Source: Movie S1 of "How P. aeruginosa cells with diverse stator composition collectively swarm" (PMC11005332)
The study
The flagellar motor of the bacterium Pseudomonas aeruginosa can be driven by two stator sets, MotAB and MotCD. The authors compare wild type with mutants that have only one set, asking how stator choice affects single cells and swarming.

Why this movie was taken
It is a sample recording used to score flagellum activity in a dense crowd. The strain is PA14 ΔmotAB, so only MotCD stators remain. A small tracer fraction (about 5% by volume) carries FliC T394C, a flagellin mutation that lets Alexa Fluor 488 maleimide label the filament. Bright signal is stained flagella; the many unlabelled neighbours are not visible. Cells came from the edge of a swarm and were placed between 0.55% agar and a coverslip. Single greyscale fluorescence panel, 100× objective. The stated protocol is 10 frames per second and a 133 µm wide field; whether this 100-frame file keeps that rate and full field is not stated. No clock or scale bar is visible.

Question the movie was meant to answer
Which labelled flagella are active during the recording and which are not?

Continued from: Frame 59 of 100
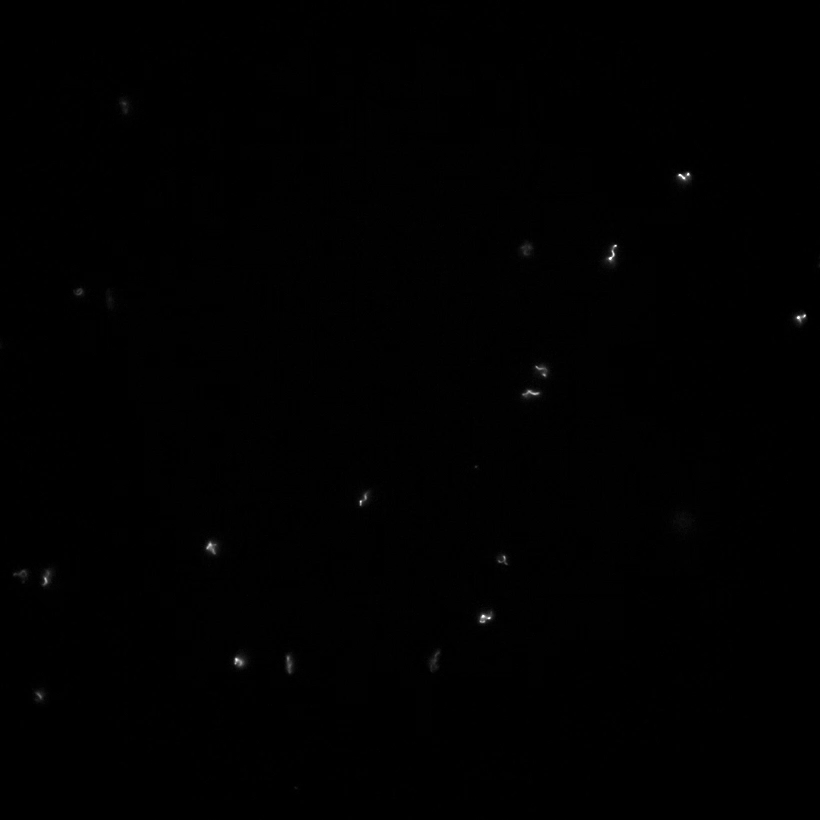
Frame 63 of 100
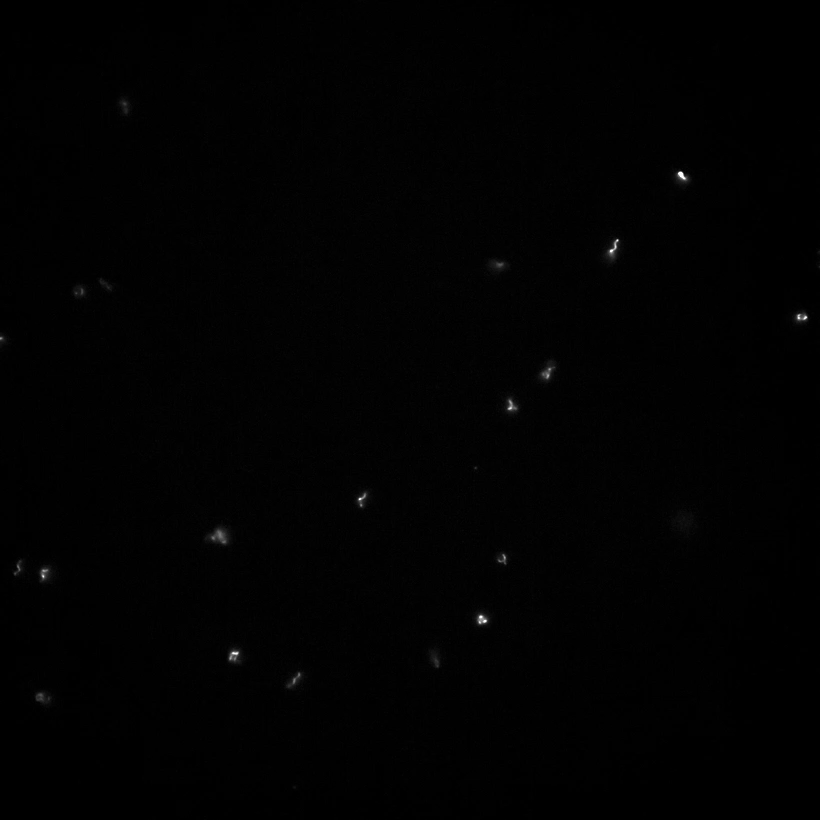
MotCD motors keep alternating between spinning and slowing, and the smooth rod at lower left now strengthens the spinning reading. Its flagellum stays rod-like for two more frames, then shows clear waves as the cell shifts about 3 µm (if the full field is kept). The helix was therefore there all along, probably blurred by rotation, although a return to focus could look similar.

The faint filament to the right of that cell swings almost crosswise for one frame, then back. A flagellum pivoting at its hook explains this better than a crowded cell body turning twice. The central pair separates from about 4 to 8 µm, both filaments still reshaping.

The bright filament above the pair keeps its hook, extending that pause to about 0.9 s at the stated rate, whereas the central cell's zigzag finally kinks. The crescent and upper-left filament barely change, supporting both idle calls, while the crescent's lower neighbour goes from spots to a ring and back.

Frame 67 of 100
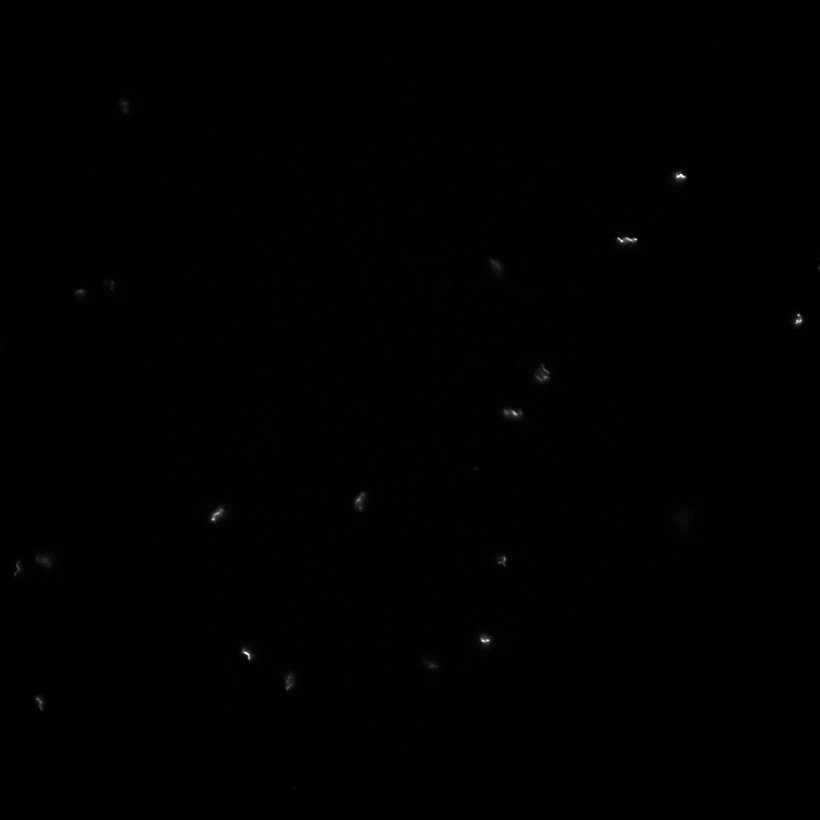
The longest hold of this bright filament so far ends, so the motor of the cell above the central pair was probably only slowed or blocked. The hook survives one more frame (about 1.0 s at the stated rate), becomes a clump, then a crisp wave lying crosswise to its old axis and kept for two frames. The cell shifts only about 2–3 µm (if the full field is kept), so pivoting at the hook or a turn of the body could have reoriented it.

The central cell's filament goes from a sharp kink to a hazy spindle for three frames, then back to a hazy kink, which fits a brief return of rotation, although local defocus is possible. In the central pair, the lower filament stretches into a wavy bar while the upper shows several strokes at once, probably successive positions within one exposure.

The upper-left filament remains fixed, and the crescent changes only slightly while its lower neighbour reshapes and moves about 3 µm. The faint wave near the left edge also nearly holds its form, making it another candidate for a paused motor.

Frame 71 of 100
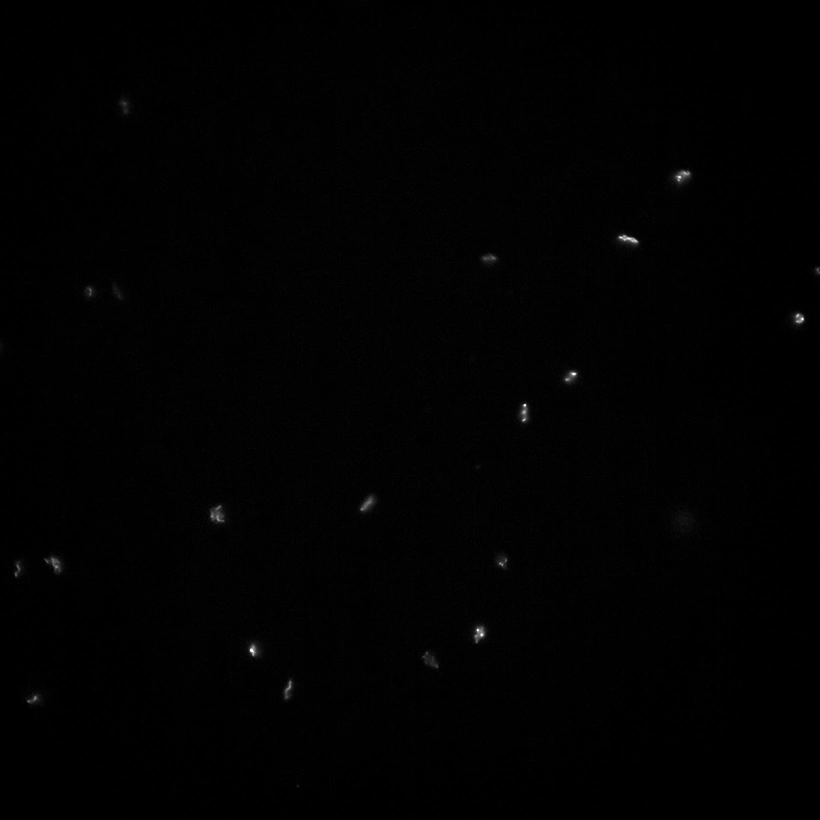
MotCD motors go on switching between slow and fast phases, and two cells show the change clearly. The bright filament above the central pair keeps its new crosswise wave for two more frames, making a hold of about 0.3 s at the stated rate, then tilts and thickens into a smoother bar. The central cell's filament keeps a kinked form for three frames, so it was not spinning steadily as I suggested, then smooths into a rod for two. Renewed rotation would explain both, although tilt or defocus could too.

The central pair behaves independently: the upper cell moves about 5 µm (if the full field is kept), while its partner shifts about 2 µm. The partner's filament swings crosswise into a row of three spots, probably successive helical turns, and holds it for two frames in another brief pause.

The wave at the left edge stays fixed while its neighbour sharpens and reshapes, strengthening its idle call; the upper-left filament is also unchanged. The crescent stays put but becomes Y-like, so slight turning or tilting remains possible.

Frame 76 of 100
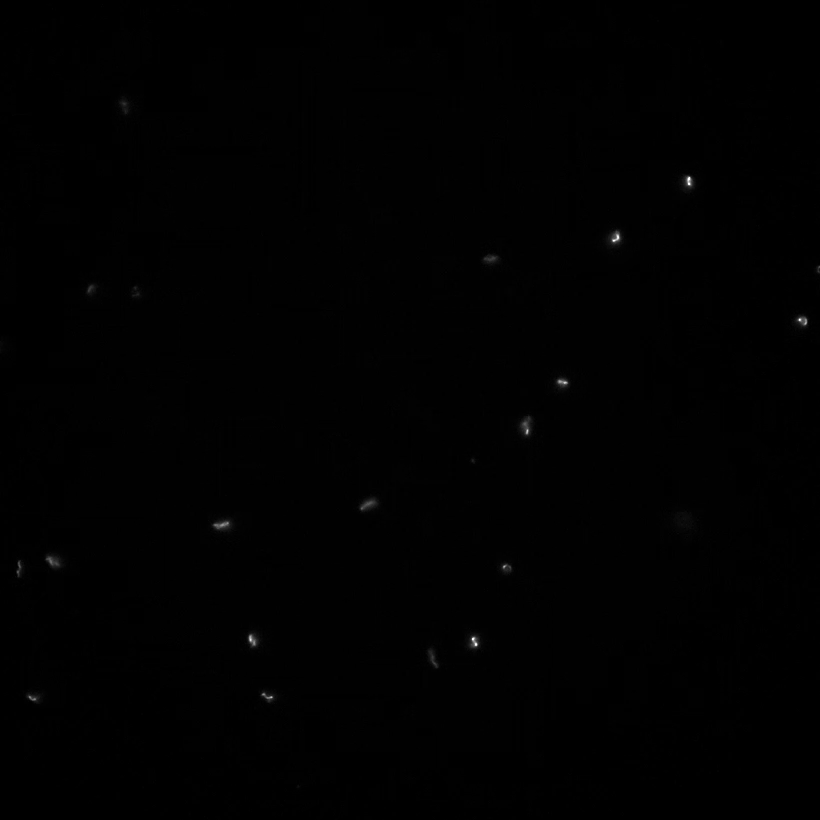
MotCD motors appear to have left their holds in the most active cells. The bright filament above the central pair sharpens into a wave for one frame, then passes through an arc and an X-like form to a compact hook. Its upper-right neighbour curls from a wave into a tight spot, probably as its helix turns end-on.

In contrast, the central cell stays a smooth rod throughout, about 0.5 s at the stated rate, barely moving. Fast spinning against a blocked body would fit, but a slightly defocused, idle filament is equally possible because the rod itself hardly changes.

The crescent opens into a broken ring, then contracts to a small ring while its cell shifts about 1 µm (if the full field is kept). Calling it idle now looks unsafe; slow turning or tilting is likelier. The left-edge wave keeps its kink until frame 74, about 1.1 s in all, but bends the other way in the last two frames, so it too may be turning again. Only the upper-left filament remains clearly fixed. One lower-left cell moves about 3–4 µm as its filament swings crosswise, by thrust or crowd flow.

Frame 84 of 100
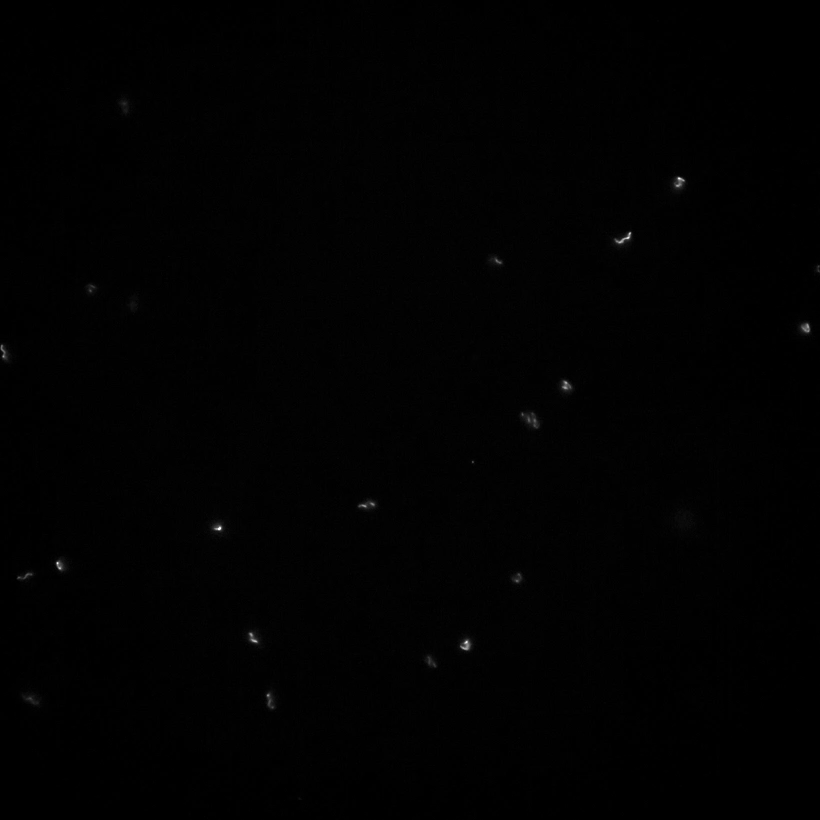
MotCD motors keep cycling through brief slow phases, and the left-edge wave can no longer be scored as idle. Its filament stays roughly upright at first, then blurs and ends crosswise while its cell shifts only about 1–2 µm (if the full field is kept). A motor restart with pivoting at the hook would fit, though pushing by neighbours could also turn it.

The central cell's smooth rod breaks into clear waves, so a helix was there all along. Renewed slowing is likelier than simple refocusing, because its orientation also changes, which weakens my defocused-idle alternative.

The bright filament above the central pair passes through haze, clump and branched forms to a crisp, slightly tilting wave, while its neighbour stays ring-like, probably end-on or wrapped. The crescent's cell drifts about 2–3 µm as its small ring breaks into a spotted clump, so it is not a clear idle case. Two other flagella enter compact holds: the lower-left one as a bright comma from frame 80, and the faint far-left one as an arc with a spot from about frame 81. Both reshaped shortly before, so these look like pauses or wrapped states. The upper-left filament remains unchanged, while a crisp new wave comes into view at the extreme left edge.

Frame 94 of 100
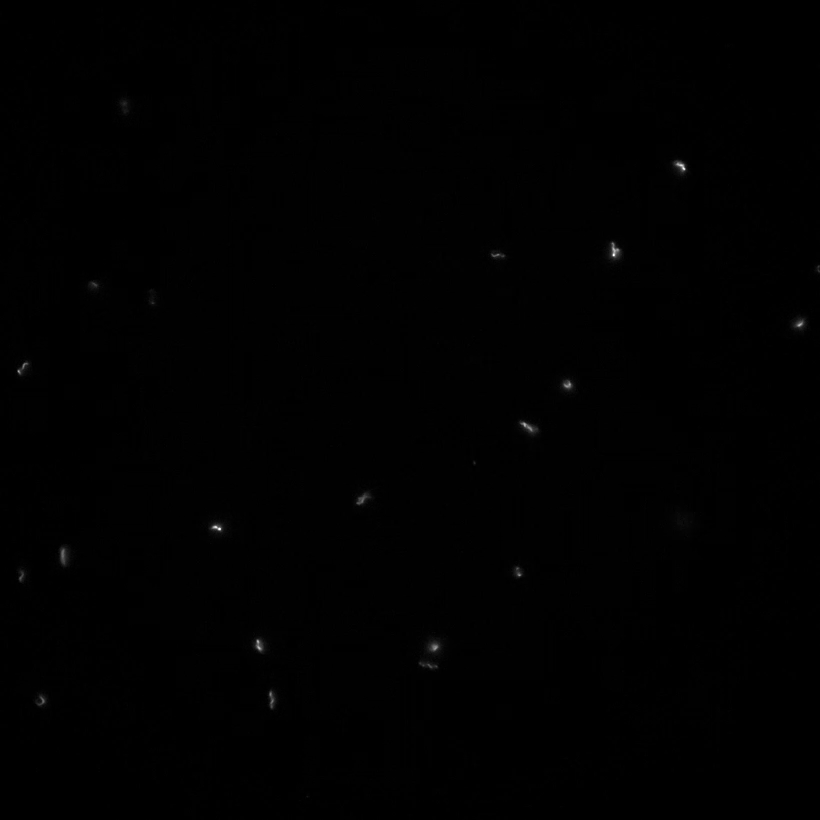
MotCD motors still turn and hold independently, even in close neighbours. The central pair's lower filament, hazy and multi-stroked just before, snaps into one crisp S-shaped wave at frame 85 and keeps it through frame 92, about 0.7 s at the stated rate. It then doubles and smears into a bar, which fits a pause followed by renewed turning. Its upper partner changes between spots and arcs during that hold, so a crowd-wide stop or focus change is unlikely.

The bright filament above the pair goes from wave to broken ring, arc and branched forms, consistent with a helix seen end-on, then from the side. Its upper-right neighbour briefly becomes a smooth rod, probably spinning fast. The lower-left comma changes at frame 89 and the faint far-left flagellum at 91–92, ending holds of about 0.8–1.0 s, so neither was permanently idle.

The new left-edge cell moves about 4 µm inward (if the full field is kept), its filament turning ring-like and then wavy again. In the lower centre, a bright cell moves about 5 µm until its flagellum lies beside a dimmer one; thrust or crowd flow could explain both. The upper-left filament remains fixed and the best idle candidate, though it is dim and poorly resolved.

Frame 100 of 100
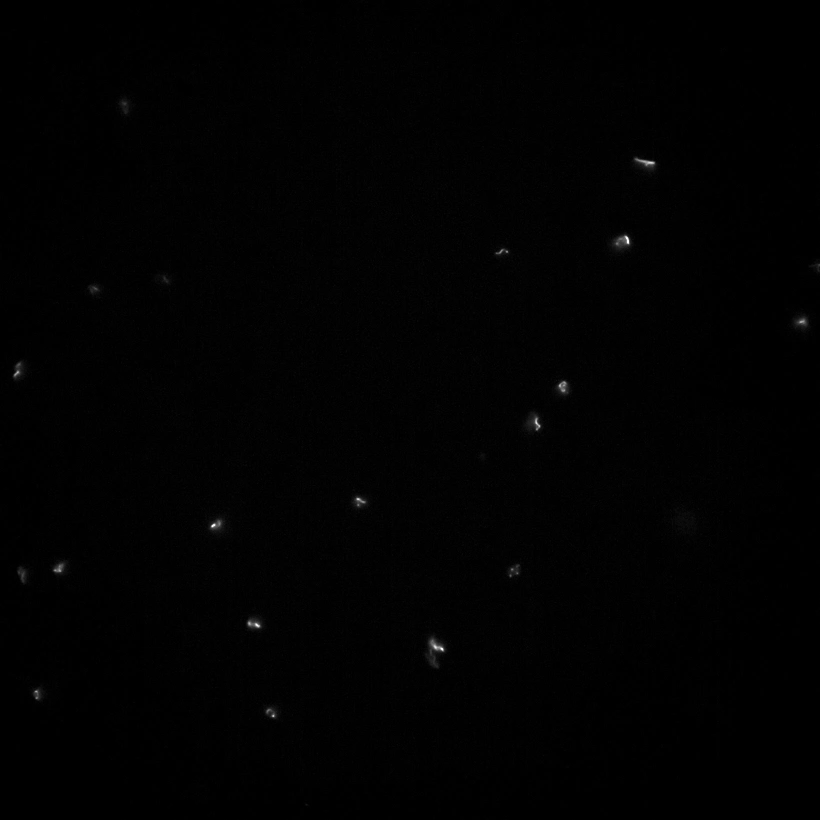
MotCD motors are still cycling between holds and turning as the recording ends, about 10 s in at the stated rate. The lower filament of the central pair re-forms an upright wave by frame 95 and roughly keeps it through frame 99, then hooks over with haze beside it. That is a second slow phase soon after the last, while its upper partner keeps reshaping.

The upper-right cell gives the best evidence for thrust. Its filament runs through wave, compact and split forms while the cell travels about 6 µm from frame 96 to 100, roughly 15 µm/s (if the full field and stated rate are kept), then becomes a sharp, straight rod. A fast-spinning extended helix would look like this, although crowd flow could add to the travel.

The upper-left filament stays put with only slight change, so it remains the one plausible idle flagellum. It has kept its place to within a fraction of a micrometre while neighbours drifted by several, so the cell is probably stuck to a surface, which could hold its filament still too. Most other resolvable flagella reshaped at some point and are probably active, if intermittently; without visible bodies, jostling or wrapping cannot be fully excluded.

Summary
Each tracer cell turns a helical FliC filament with a rotary motor that only MotCD can drive here. Most labelled flagella reshape within a frame or two (first clear by frame 10, about 1 s at the stated 10 frames per second), so MotCD probably keeps most motors turning in the crowd. That activity is intermittent. The bright filament above the central pair holds a zigzag from frame 41 to 48 (about 0.7 s), reshapes, then holds a hook from 54 to 64 (about 1.0 s). The central pair's lower filament holds from 85 to 92 while its partner keeps reshaping, so pauses are local. The crescent, left-edge, lower-left and far-left flagella also hold for about 0.7–1.2 s at times.

Turning rarely carries cells far. Many net shifts are only a few micrometres, if the full field is kept. Three cells go further: the upper-right cell (about 19 µm in 10 s), the bright lower-centre cell below the crescent (about 16 µm) and the faint far-left cell (about 10 µm). The upper-right cell moves unevenly: it advances until about frame 62, stalls, then covers about 6 µm in the last 0.4 s. Its filament ends as a straight rod, probably a helix blurred by fast spinning. The dim upper-left filament changes in single steps at frames 25 and 34, then barely at all.

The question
The movie answers the question partly. Most of the roughly twenty labelled flagella are probably active at some point: the bright filament above the central pair, its upper-right neighbour, the central pair, and the lower-left and lower-centre cells (compare frames 1, 31, 55, 71 and 100). Only the upper-left filament remains plausibly inactive, best seen in frames 34–100, though it is dim. Its cell keeps its place to a fraction of a micrometre, so it is probably stuck. The crescent was active until frame 9, looked idle around frames 45–67, then became Y-like at 71, a ring by 76 and spots at 100, so it is uncertain. The left-edge wave held from 63 to 74, then reshaped. Hazy flagella cannot be scored.

Reshaping is indirect evidence, because crowd jostling can turn a filament and wrapping can hide rotation. The companion recordings support the reading. In the ΔmotCD crowd, 13 of 14 tracked flagella change only slightly from one frame to the next; nearly unchanged steps make up about 84% there, 68% in wild type and 46% here. With one recording per strain this is a comparison, not a measured fraction of active cells, and this movie alone cannot show what losing MotAB changes.

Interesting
1. Individual flagella hold their shape for about 0.7–1.0 s while neighbours reshape (frames 41–48, 54–64, 85–92). I am fairly sure of the holds, unsure of the cause. Contact is a good candidate: in other work bead-labelled P. aeruginosa motors turn continuously for tens of seconds (PMC13584743), and in soft agar the filaments swing between pores and are briefly trapped (PMC13188907). Reversals or stator loss could also slow the motor. High-speed imaging of ΔmotAB, ΔmotCD, wild-type and reversal-defective tracers, dense and diluted, would separate these.

2. Activity and travel are loosely linked. The filament above the central pair reshapes repeatedly with less than 2 µm net movement, whereas the upper-right cell travels in bursts. Slowly changing flagella in the ΔmotCD recording still drift up to about 6 µm, so shifts of that size here need not mean thrust, and an active crowd may push harder. Crowding may turn thrust into stirring or shoving. I am moderately sure of the mismatch; flow is unmeasured. Stator-less tracers in this same crowd, with labelled bodies, would give the passive contribution.

3. Some flagella switch abruptly between compact rings and extended waves (the left-edge flagellum at 39–40, the lower-centre one at 41–42, the left-edge newcomer at 88–91). They may wrap around the body and unwrap, a state reported in P. aeruginosa itself (PMC11853445), perhaps helping trapped cells escape. This is a guess, since end-on views look similar. Two-colour body and filament imaging in three dimensions would decide.

